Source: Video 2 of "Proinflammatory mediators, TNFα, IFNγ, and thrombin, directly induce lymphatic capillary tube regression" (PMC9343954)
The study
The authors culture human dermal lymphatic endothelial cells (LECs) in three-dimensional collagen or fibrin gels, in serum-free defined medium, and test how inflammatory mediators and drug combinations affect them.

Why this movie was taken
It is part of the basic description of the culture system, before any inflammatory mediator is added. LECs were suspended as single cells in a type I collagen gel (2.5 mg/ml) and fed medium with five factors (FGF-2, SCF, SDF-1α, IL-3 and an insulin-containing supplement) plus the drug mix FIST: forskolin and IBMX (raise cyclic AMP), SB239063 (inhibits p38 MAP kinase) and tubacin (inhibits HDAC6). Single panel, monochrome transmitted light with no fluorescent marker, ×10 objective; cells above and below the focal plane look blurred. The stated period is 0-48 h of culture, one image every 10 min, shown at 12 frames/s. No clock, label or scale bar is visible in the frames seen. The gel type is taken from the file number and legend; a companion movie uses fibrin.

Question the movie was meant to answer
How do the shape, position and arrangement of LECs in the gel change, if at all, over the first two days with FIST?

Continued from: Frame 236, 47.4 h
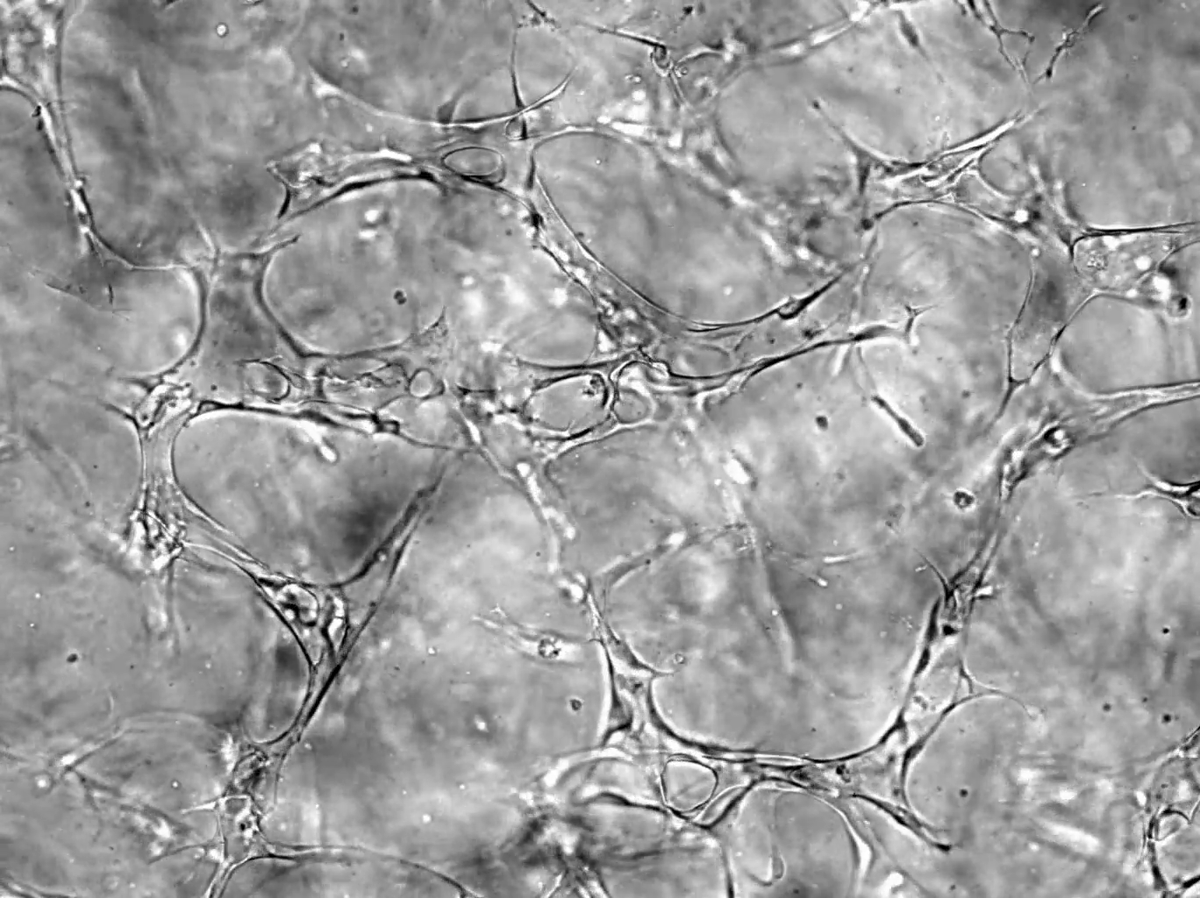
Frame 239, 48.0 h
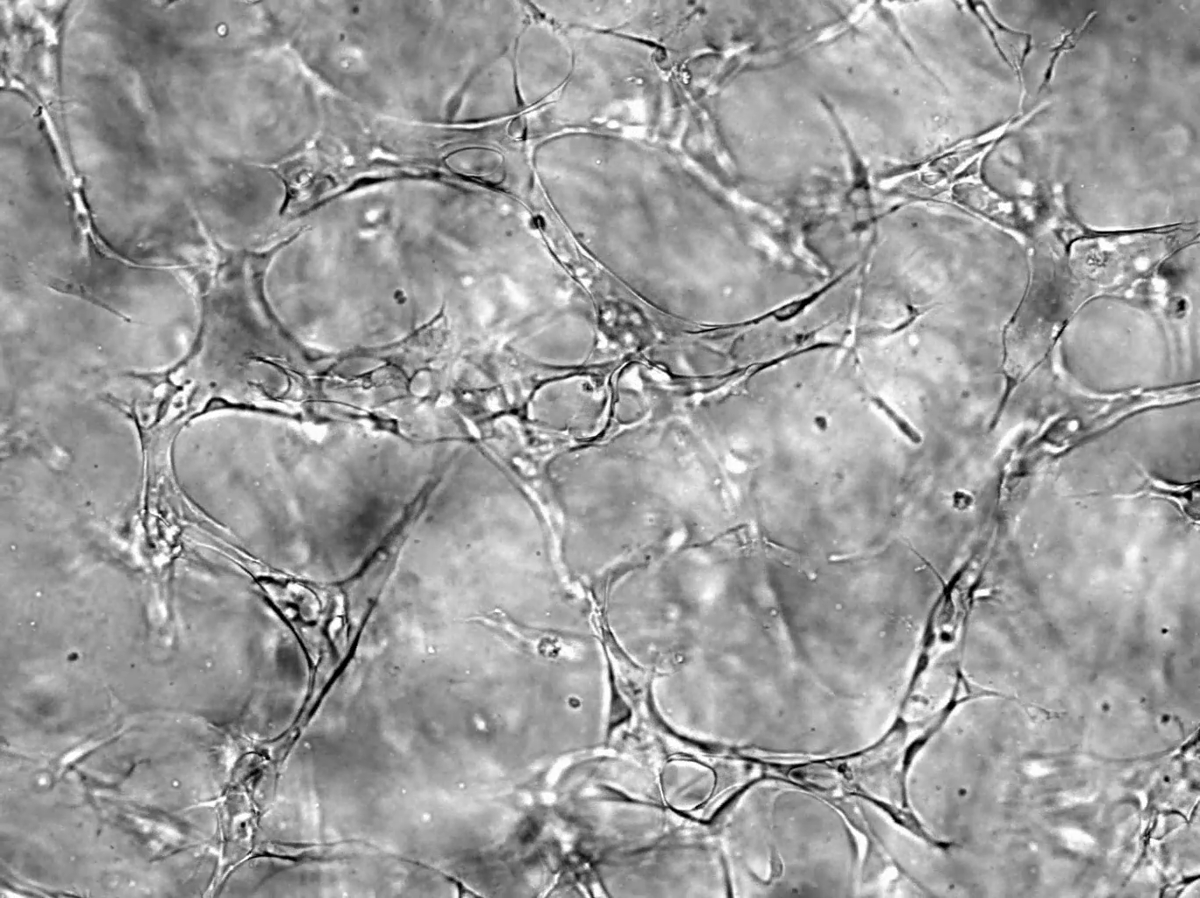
The LECs spend the last half hour completing the repaired link rather than changing the network's overall plan. In the left limb of the U, the beaded strand closes its last short gap and becomes a smoother, nearly continuous thin cord by 48.0 h. It runs into the lower foot, whose upper part narrows as though drawn into line. Cytoplasm spreading along the strand and tension between its two ends would explain this, and the smooth course supports a real reconnection, though a junction cannot be seen.

Other links change little. Above the lower-right junction, the vertical cord remains drawn out to a thin strand, so its contact there still looks weak. The central cord's right-hand tip loses its small fork and becomes a finer spike.

The upper-cord oval and bottom-cluster compartment barely change, so these spaces are stable over this interval, but their continuity with a wider lumen remains unproven.

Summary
LECs grip collagen, extend protrusions, meet neighbours and pull on shared links, probably through integrins, actomyosin, microtubules and cell-cell junctions. At 0 h they were mostly solitary, round or finely spiked. Within 1.2 h many became star-shaped, and by 5 h fewer, longer processes were linking some cells into loose chains. Reaching generally outpaced movement of cell bodies. Clear compartments appeared from about 2.4-3.2 h, but several early ones later disappeared, in isolated cells and in linked clusters alike.

End-to-end cords formed by 14.5 h, joined into branches by about 18 h and enclosed meshes by 25 h. Links then failed, changed partners and reformed continually. A U-shaped cord assembled by about 34.5 h; its left limb broke by 43.4 h and reconnected by 48 h. Two later compartments lasted: an oval in the upper cord that opened at about 25 h and lengthened, and a paired space in the bottom cluster whose dividing wall vanished at 42.6-43.0 h. The final population is a connected, still-remodelling network with candidate lumen segments, but no demonstrated continuous tube.

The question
The movie answers clearly for this culture: LECs change from scattered, compact or spiky cells (0 h) to elongated, aligned cells (14.5 h), then to multicellular cords (28.6 h) and an interconnected mesh (37.7 and 48.0 h). Distinct images are about 20 min apart, so event times carry that uncertainty. Position is answered only partly. Many bodies shifted little early and were later drawn along cords, but cells leaving focus and lack of nuclear tracking prevent a full account. Lumen formation is also only partly answered, because transmitted light cannot show whether clear spaces are intracellular, sealed or continuous.

The movie does not show that FIST causes the changes, since there is no untreated comparison in collagen. The companion fibrin movies fit a contribution: with FIST, many LECs hold clear compartments by 5 h and form wide closed meshes by 25 h, whereas without FIST few do and the field at 48 h is mainly thin, broken cords and debris. That is one field each in another gel, and it does not separate the four drugs.

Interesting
First, cavity fate differs with time. The upper-cord oval grew roughly threefold in length between 25 and 44 h, and two bottom-cluster spaces merged into one, which resembles the vacuole fusion that builds lumens in blood endothelial cells [PMC5598984]. The central-cord lens instead opened into the gap between strands, and earlier cavities vanished by about 25 h, including one in a linked cluster. Cord neighbours may help but are not sufficient. I am confident of the merging, less of the cause. Confocal imaging of membrane, VE-cadherin and podocalyxin with a fluid tracer would test this.

Second, the broken limb of the U reconnected along nearly its former course, where a beaded tail had remained. Aligned collagen or the leftover thread may guide repair. The reconnection is fairly secure, the guidance speculative. Collagen reflection imaging with laser cutting, and local collagenase to erase the track, would test it.

Third, meshes acquire smooth, inward-curving borders and severed ends shorten, suggesting cords under sustained tension even with forskolin and IBMX present. Tension is likely; its source is uncertain. Laser recoil and bead-based traction measurements, with and without Rho-kinase or myosin inhibition and each FIST component, would test it.

